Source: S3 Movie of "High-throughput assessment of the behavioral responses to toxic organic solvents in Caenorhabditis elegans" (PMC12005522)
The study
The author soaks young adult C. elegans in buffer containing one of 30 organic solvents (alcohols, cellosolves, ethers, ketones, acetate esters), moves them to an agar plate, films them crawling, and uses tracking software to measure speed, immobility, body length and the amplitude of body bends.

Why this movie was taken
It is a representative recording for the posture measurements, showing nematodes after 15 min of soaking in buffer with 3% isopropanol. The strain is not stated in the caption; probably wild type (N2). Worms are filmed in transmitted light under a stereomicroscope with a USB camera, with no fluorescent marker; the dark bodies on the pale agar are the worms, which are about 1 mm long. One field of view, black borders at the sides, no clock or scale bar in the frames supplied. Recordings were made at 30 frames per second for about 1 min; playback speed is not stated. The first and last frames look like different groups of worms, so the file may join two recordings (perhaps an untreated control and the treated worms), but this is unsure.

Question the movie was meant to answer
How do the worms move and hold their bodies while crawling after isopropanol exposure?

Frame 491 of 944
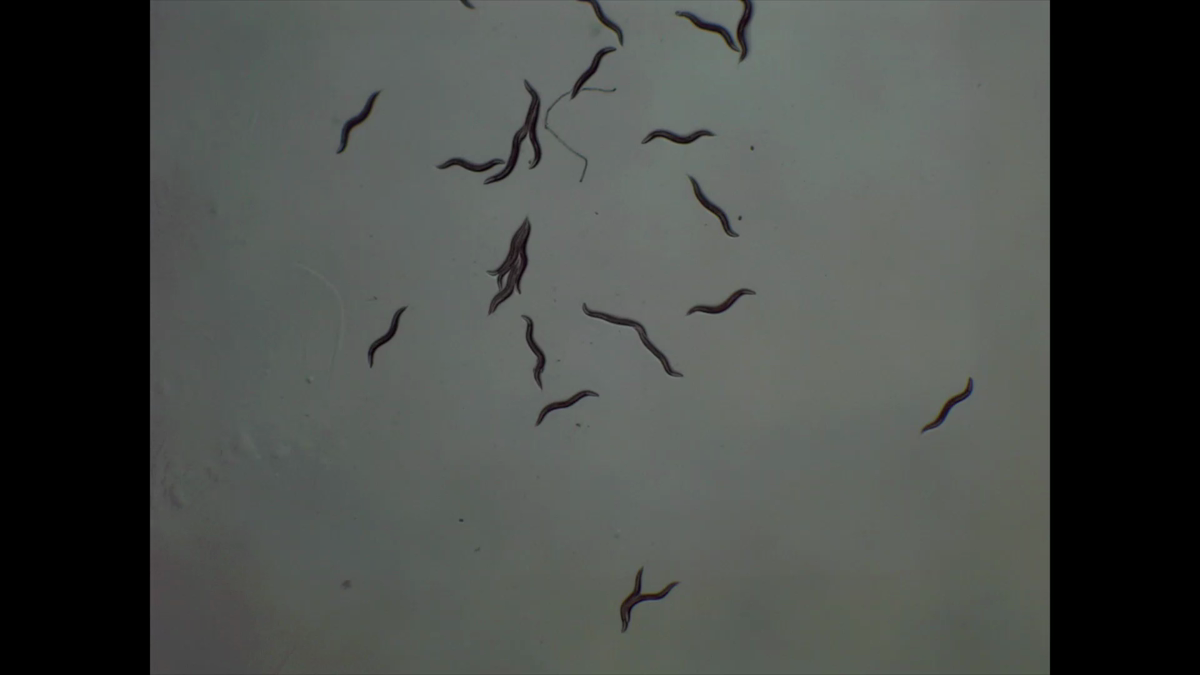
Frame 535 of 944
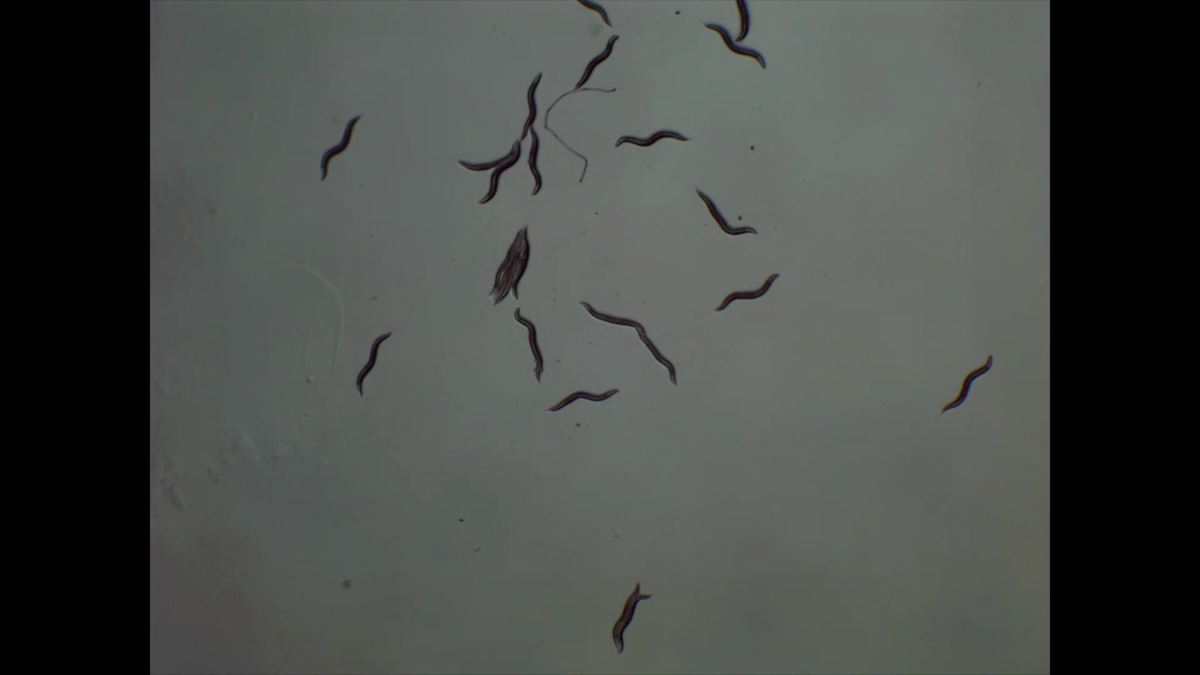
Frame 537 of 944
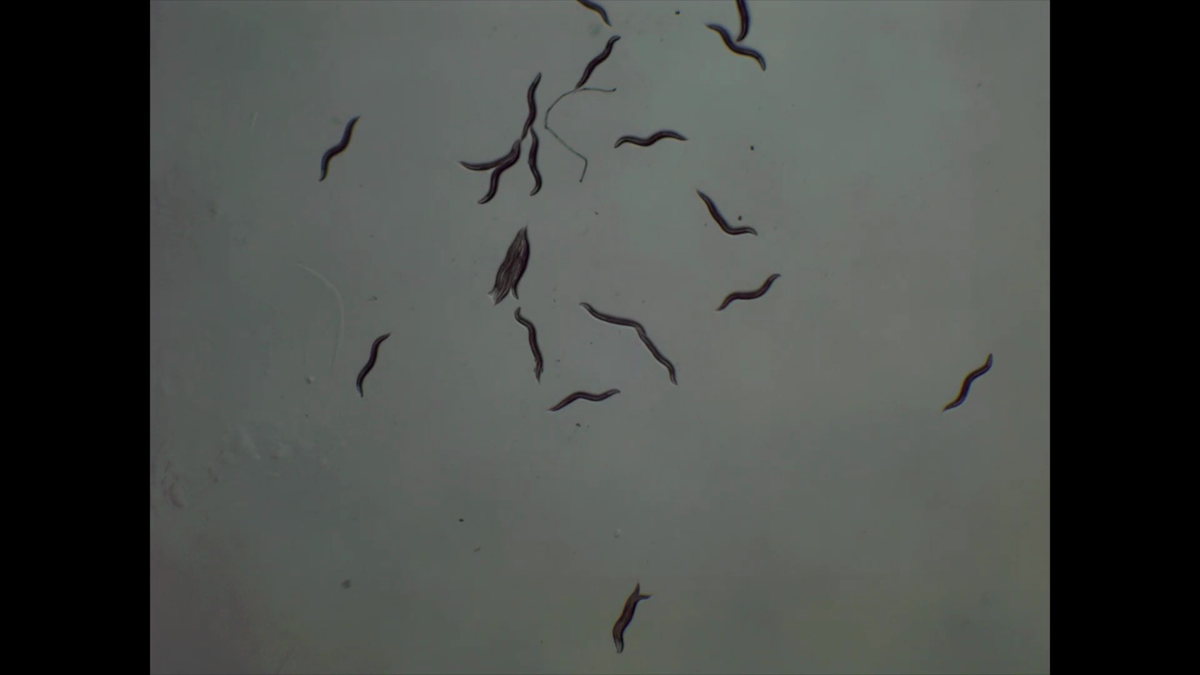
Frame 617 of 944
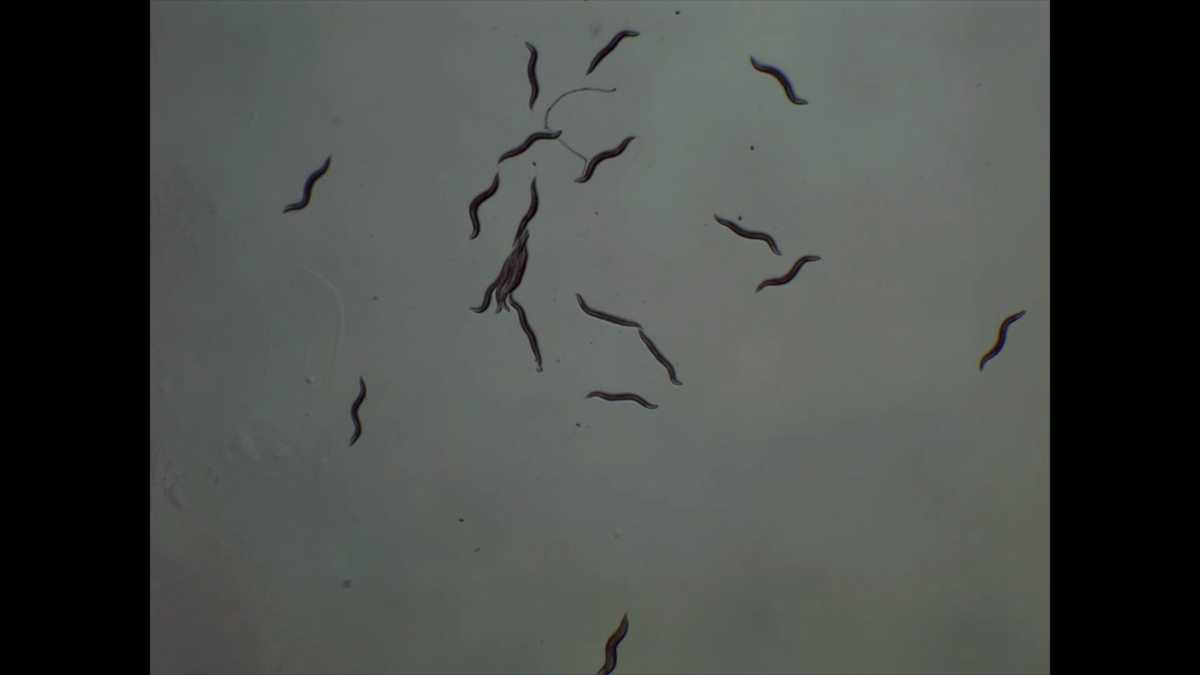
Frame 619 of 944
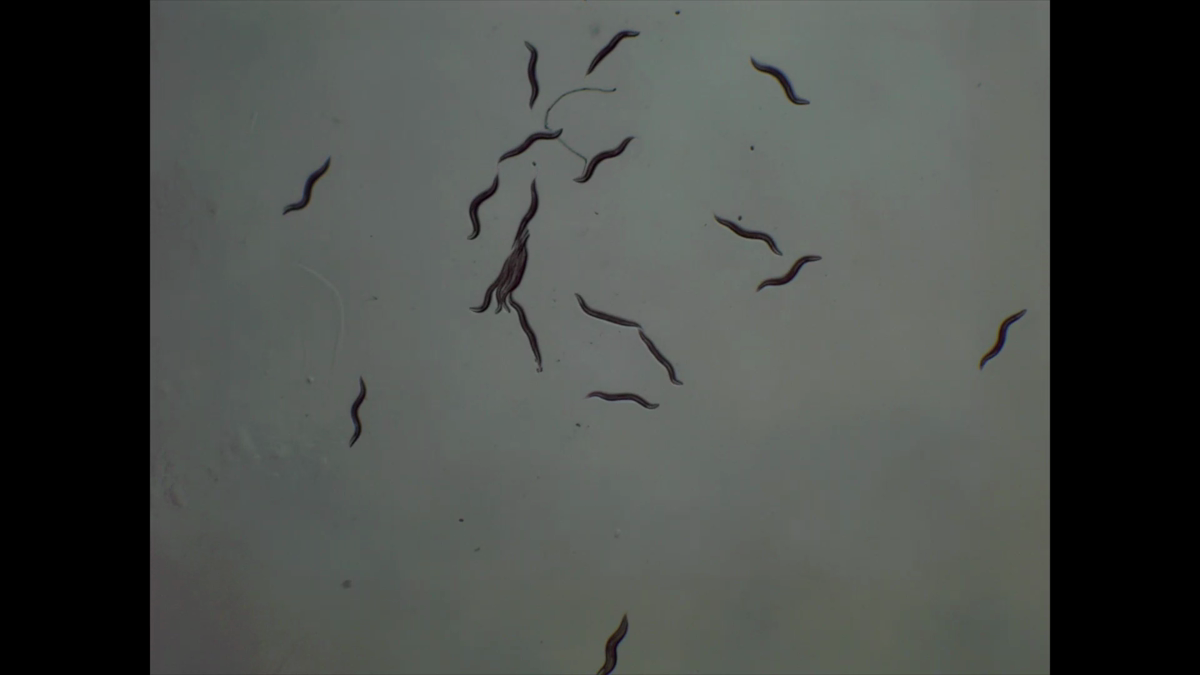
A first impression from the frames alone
Isopropanol flattens the bends and lowers grip while leaving the bending rhythm nearly normal. Treated worms hold gentle S-shapes, against the deep S/W shapes of controls. In my notes the end-to-end distance is about 95-96% of centreline length, against 85-87% in controls. Bend cycles overlap between groups (about 46-65 frames treated, 43-82 control), yet travel per cycle falls from about 0.45 to about 0.3 body length. In the worm measured, arches drift backward on the agar. A general depressant would be expected to slow the rhythm too. A split between amplitude and rhythm suggests that isopropanol acts on motor or muscle gain, or on body/agar mechanics (a wetter surface gives less grip), more than on the oscillator. The cause is inference, from few worms on one plate per group.

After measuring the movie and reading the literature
Isopropanol worms bend less, near-normal rhythm
In this movie all 14 measured isopropanol-treated worms were straighter than every control, and all 14 gained less ground per bend than the typical control, while their bending rhythm overlapped with normal as long as the body wave was running; why they lose ground is not settled.

What cannot be tested comes first. There is one plate per group, no second isopropanol movie, no measure of surface wetness and no recording from nerve or muscle. The cause is therefore untested, and the claim covers 14 treated and 14 control worms with a running body wave.

A crawling worm passes bends from head to tail. The ground it gains depends on how often bends come and how well each one pushes. I tracked every free worm's midline in S3 Movie.

The observation holds. All 14 treated worms are straighter than every control (end-to-end distance 0.930 v 0.837 of length). All 14 gain less ground per cycle than the control median, although 9 remain inside the control range; the medians are 0.40 and 0.48 body length. All 14 periods lie within the control range, but 11 are slower than its median (62 v 52 frames, p=0.19). Frequency is thus not shown to be equal, only not shown to differ.

The rhythm claim is limited further. Of 16 tracked treated worms, 10 had a spell of poor, slow or reversed wave, against 3 of 14 controls, and some slowed late in the clip.

Is the agar slicker? A force balance on the measured shapes predicts travel in both groups with the same sideways-to-lengthwise drag ratio. Treated over control is 0.92, interval 0.60-1.32. Synthetic worms show that it ranks grip correctly but reads about twofold high. Lower grip is not needed, yet a fall of up to 40% is not excluded.

Does flattening itself cost ground? Mostly not, by these tests. Rescaling bends hardly changed predicted travel, and at K=50 flattening gives about 30% of the loss. I first credited a flattened midbody. A further check withdrew that: untreated S4 worms show the same midbody ratio, and smoothing creates part of it. In the paper, tax-4 and osm-9 worms flatten in isopropanol but are not slowed at 3%, though at another exposure time.

My reading, at about 55%, is that the body wave itself changes and slips more on ordinary agar. 'Lowers grip' in the surface sense is not supported; amplitude and rhythm coming apart is supported for running waves; muscle or motor gain in place of the oscillator is undecided.

The paper already reports the lower amplitude and speed. Rhythm, travel per cycle and slip are absent from the text searched and figures viewed. With ethanol's known effects, this is a modest new case of a known kind.

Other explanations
1. Wetter or slicker agar (about 20%). For: a 30 uL droplet goes onto the plate and is wiped by hand; K may be down to 0.60 of control. Against: point estimate 0.92.
2. General depression slowing rhythm as well as depth (about 20% as main cause). For: 11/14 treated are slower than the control median; more failed windows; later slowing. Against: depth changes in 14/14 with no overlap, while 14/14 periods lie within the control range; S4 controls are slower (69 frames) yet normally bent.
3. Plate or selection effect (about 5%). Against: 45 controls on three plates have slip measure 0.69-0.90 (5th-95th percentile); treated differ, p=2e-6, frequency p=0.38. One treated plate only.
4. Measurement artefact: smoothing weakens shallow bends; it affects the amplitude size and midbody profile, not the non-overlapping straightness.
5. Oscillator against motor neuron, muscle or proprioceptive coupling: cannot tell. tax-4 and osm-9 mutants still flatten (Fig 6, S15), so those chemosensory routes are not required.
6. Flattening is not by itself the reason for lost speed: in tax-4 and osm-9, 3% isopropanol lowers amplitude at 15 min but does not lower speed at 1 h (S14). Exposure times differ and mutant baseline speed is low, so this is suggestive only.

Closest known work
Nearest: PMC12005522 (opened): same amplitude and speed falls. New here: running-wave frequency, travel per cycle and slip in 14 v 14 worms.
PMC3969370 (opened, passages): in ethanol, immersed worms bend at lower frequency and most head bends do not propagate. Similar wave failure with another alcohol; differs in ethanol, liquid and lower frequency.
PMC11478065 (opened, passages): ethanol impairs speed and bending amplitude, BK channel involved; no frequency split in passages returned.
PMC6629859 (opened, keyword search, no match): BK clustering and ethanol's effect on movement.
PMC13518797 (opened, passages): resistive-force view of slip in crawling; no solvent in those passages.
Ethanol lowering amplitude and speed is the source's reference 20, not opened.

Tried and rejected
'Midbody flattened most' was withdrawn as an isopropanol effect: S4 controls show the same ratio and smoothing causes part of it. 'Flattening alone lowers grip' was rejected: scaling tests failed to move travel and it gives at most about 30% at K=50. Tail/head curvature does not differ (p=0.28). Whole-track periods mixed in reversals (269 frames in a worm starting at 53), so windows were used. Direct thrust/drag sums were too noisy. The fit also gave low apparent K (19, 24) for butanone and THF worms, either real slip or a model failure on very bent worms, so a known-grip biological control is lacking. Late v early wave failure (18/42 v 2/25 windows) mixes different worms. Searches for wet-surface crawling and drag returned mostly unrelated papers.

